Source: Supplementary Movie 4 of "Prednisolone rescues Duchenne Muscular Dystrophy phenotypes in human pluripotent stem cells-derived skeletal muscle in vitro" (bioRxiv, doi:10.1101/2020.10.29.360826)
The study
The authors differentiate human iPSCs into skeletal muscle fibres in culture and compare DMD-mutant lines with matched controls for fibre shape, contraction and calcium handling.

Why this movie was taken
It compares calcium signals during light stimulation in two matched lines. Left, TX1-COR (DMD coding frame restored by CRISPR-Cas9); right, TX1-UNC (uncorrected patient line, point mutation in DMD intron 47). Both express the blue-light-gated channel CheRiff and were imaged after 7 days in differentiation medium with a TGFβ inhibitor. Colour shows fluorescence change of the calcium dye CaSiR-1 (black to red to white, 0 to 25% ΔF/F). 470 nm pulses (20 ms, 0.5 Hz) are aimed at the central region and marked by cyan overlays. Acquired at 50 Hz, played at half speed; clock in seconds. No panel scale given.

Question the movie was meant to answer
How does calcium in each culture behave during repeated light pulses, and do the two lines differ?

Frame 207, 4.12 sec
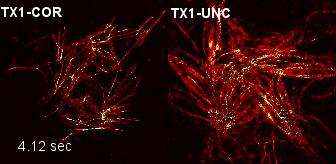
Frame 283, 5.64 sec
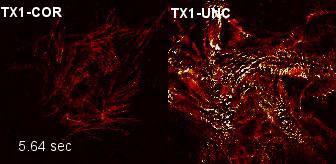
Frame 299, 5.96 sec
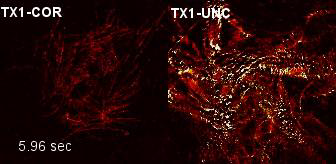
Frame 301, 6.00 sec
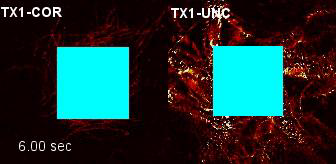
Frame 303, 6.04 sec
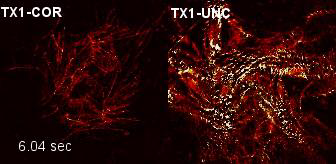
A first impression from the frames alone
One corrected fibre answers every other pulse (1 and 3, not 2 and 4). Seen: the long fibre is lit along its length after the first pulse (4.12 to 4.46 s) and the third (8.20 to 8.88 s). It is missing after the second (6.16 to 6.50 s) and the fourth (10.24 to 10.58 s), while the central network fires every time. Established: 2:1 capture occurs in excitable cells when recovery outlasts the stimulus interval. A 2 s interval is very long for sodium-channel recovery, which makes this unusual. Inference: slow CheRiff recovery, slow inactivation in a depolarised immature fibre, or an unreliable relay from another cell could cause it. Four pulses cannot exclude chance.

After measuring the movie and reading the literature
Some muscle fibres skip alternate light pulses
In the repaired-line muscle culture, a long fibre at the edge of the lit area and two fainter ones show calcium pulses after the first and third flashes but none after the second and fourth, and fibres outside the light that answer late are generally the ones that skip flashes.

The cause is untested: there is no voltage record, map of the light channel or coupling blocker, and only four pulses. What is seen is solid. In one corrected (TX1-COR) dish the outer part of a long fibre answers pulses 1 and 3 and not 2 and 4: +150, -4, +147, -5 display units in its middle. In the silent pulses the earlier transient keeps decaying, with no bump. The lit network answers all four pulses without alternating and does not shift.

It is not one fibre. Of 11 clusters that miss any pulse, 3 alternate, 6 answer only the first pulse, and 2 miss one pulse. Two of the three alternating clusters are neighbours. The long fibre's path inside the light box does give small prompt responses at pulses 2 and 4, possibly from overlapping tissue.

I tested whether skipping goes with indirect drive. Outside the box, pixels that answer the first pulse late miss later pulses far more often: 2% miss at least one if they rise within 0.07 s, 73% at 0.17-0.30 s and 96% beyond that. The same direction holds in 3 of 3 panels of Movie 3, healthy line included, so it is not a trait of the corrected line. One DMDII fibre fires 0.80 s after the light, skips the next pulse, then fires at 0.20 and 0.55 s. A thin fibre beside the long one follows it by 0.08 and 0.18 s, and is silent both times it is silent. Such delays favour relay for these fibres.

Other results speak against a simple chain. The long fibre starts before the nearby ever-firing branch at pulse 1 (0.06 against 0.10 s), so that branch cannot be its driver there. The latency trend also exists inside the COR box, weaker, as weak direct drive would give. Pixels are not independent, and few fibres fill the late groups. Strict alternation appears in 0 of 2 other calcium movies, and Movie 5 shows no clear skipping. Residual calcium and local calcium spots before pulses 1 and 3 are confounded with success.

The paper does not report this. Fig. 5e plots group averages over the lit region, where early-answering pixels rarely skip, so its comparison is not undermined. Coupling and spike failure at branch points in cultured myotubes are already proposed (PMC5095645); directly lit or field-stimulated myotubes follow 0.5-1 Hz. What is left is a new case of a known kind: human iPSC fibres outside the light skipping slow pulses. A train of 20 or more pulses, with voltage imaging, would separate 2:1 capture from chance.

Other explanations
1. Direct but near-threshold CheRiff drive with slow recovery of the channel or of sodium current: about 30%, raised from 20%, because A starts at 0.06 s at pulse 1, nearly as early as the lit network, and its path enters the box. Against: the parallel fibre at 0.38 s and the DMDII arc at 0.80 s are very late for a 20 ms pulse. 
2. Chance: a marginal fibre failing at random. Cannot be excluded with 4 pulses; given a response at pulse 1, 1010 is one of eight patterns, only 3 of 11 failing clusters show it, and two of the three are neighbours. It is compatible with either mechanism. 
3. Priming by spontaneous local calcium: about 10%. Spots on A rise from about 3.6 s before pulse 1 and about 7.82 s before pulse 3 (22 to 48), none seen before pulses 2 and 4. Against: similar spots at 1.2-1.4 s gave no full response; decaying calcium may hide spots before 2 and 4. Residual calcium (mid base 57 and 69 before failures, 18 and 26 before successes) is equally confounded. 
4. Artefact (movement, focus, compression, saturation): under 5%. Network shift 0 px, smooth decay through failures, adjacent branch fires in the same frames.

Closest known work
Nearest: PMC5095645 (opened), rat myotubes on electrode arrays: subthreshold potentials attributed to spikes in coupled neighbours or at branch points, where spread fails. Same: coupling and low safety margin. Left as new: light-paced human iPSC fibres that skip pulses at 0.5 Hz, and the link between latency and skipping outside the light. 
PMC6190753 (opened): mature cultures synchronise, with spikes travelling from varying start points; no skipped-beat capture in passages read. 
PMC5593883 (opened): a local flash raises calcium through a whole C2C12 myotube in under 25 ms; it reports testing neighbours; no skipping in passages read. 
PMC4650824 (opened): directly lit C2C12 follow 20 ms flashes at 1 Hz, phase-locked. 
PMC7712960 (opened): human iPSC myotubes follow field stimulation at 0.33-1 Hz. 
Ten searches found no paper on 2:1 capture in cultured muscle; only passages of these papers were read.

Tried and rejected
Branch drives fibre A: rejected at pulse 1, since A starts first. Whole-culture or light-intensity alternation (ratio 0.997). Lateral movement (0 px) and a small hidden transient (residual about 0). Opposite-phase alternation (0101): 0 pixels. A line difference: TX1-UNC saturates and moves, so it was not used. Movie 3 DMDII '1010' patch: it responds late at pulse 4, so not a true repeat. My earlier remark that skipping affects dish averages is narrowed: the averaged region hardly skips.

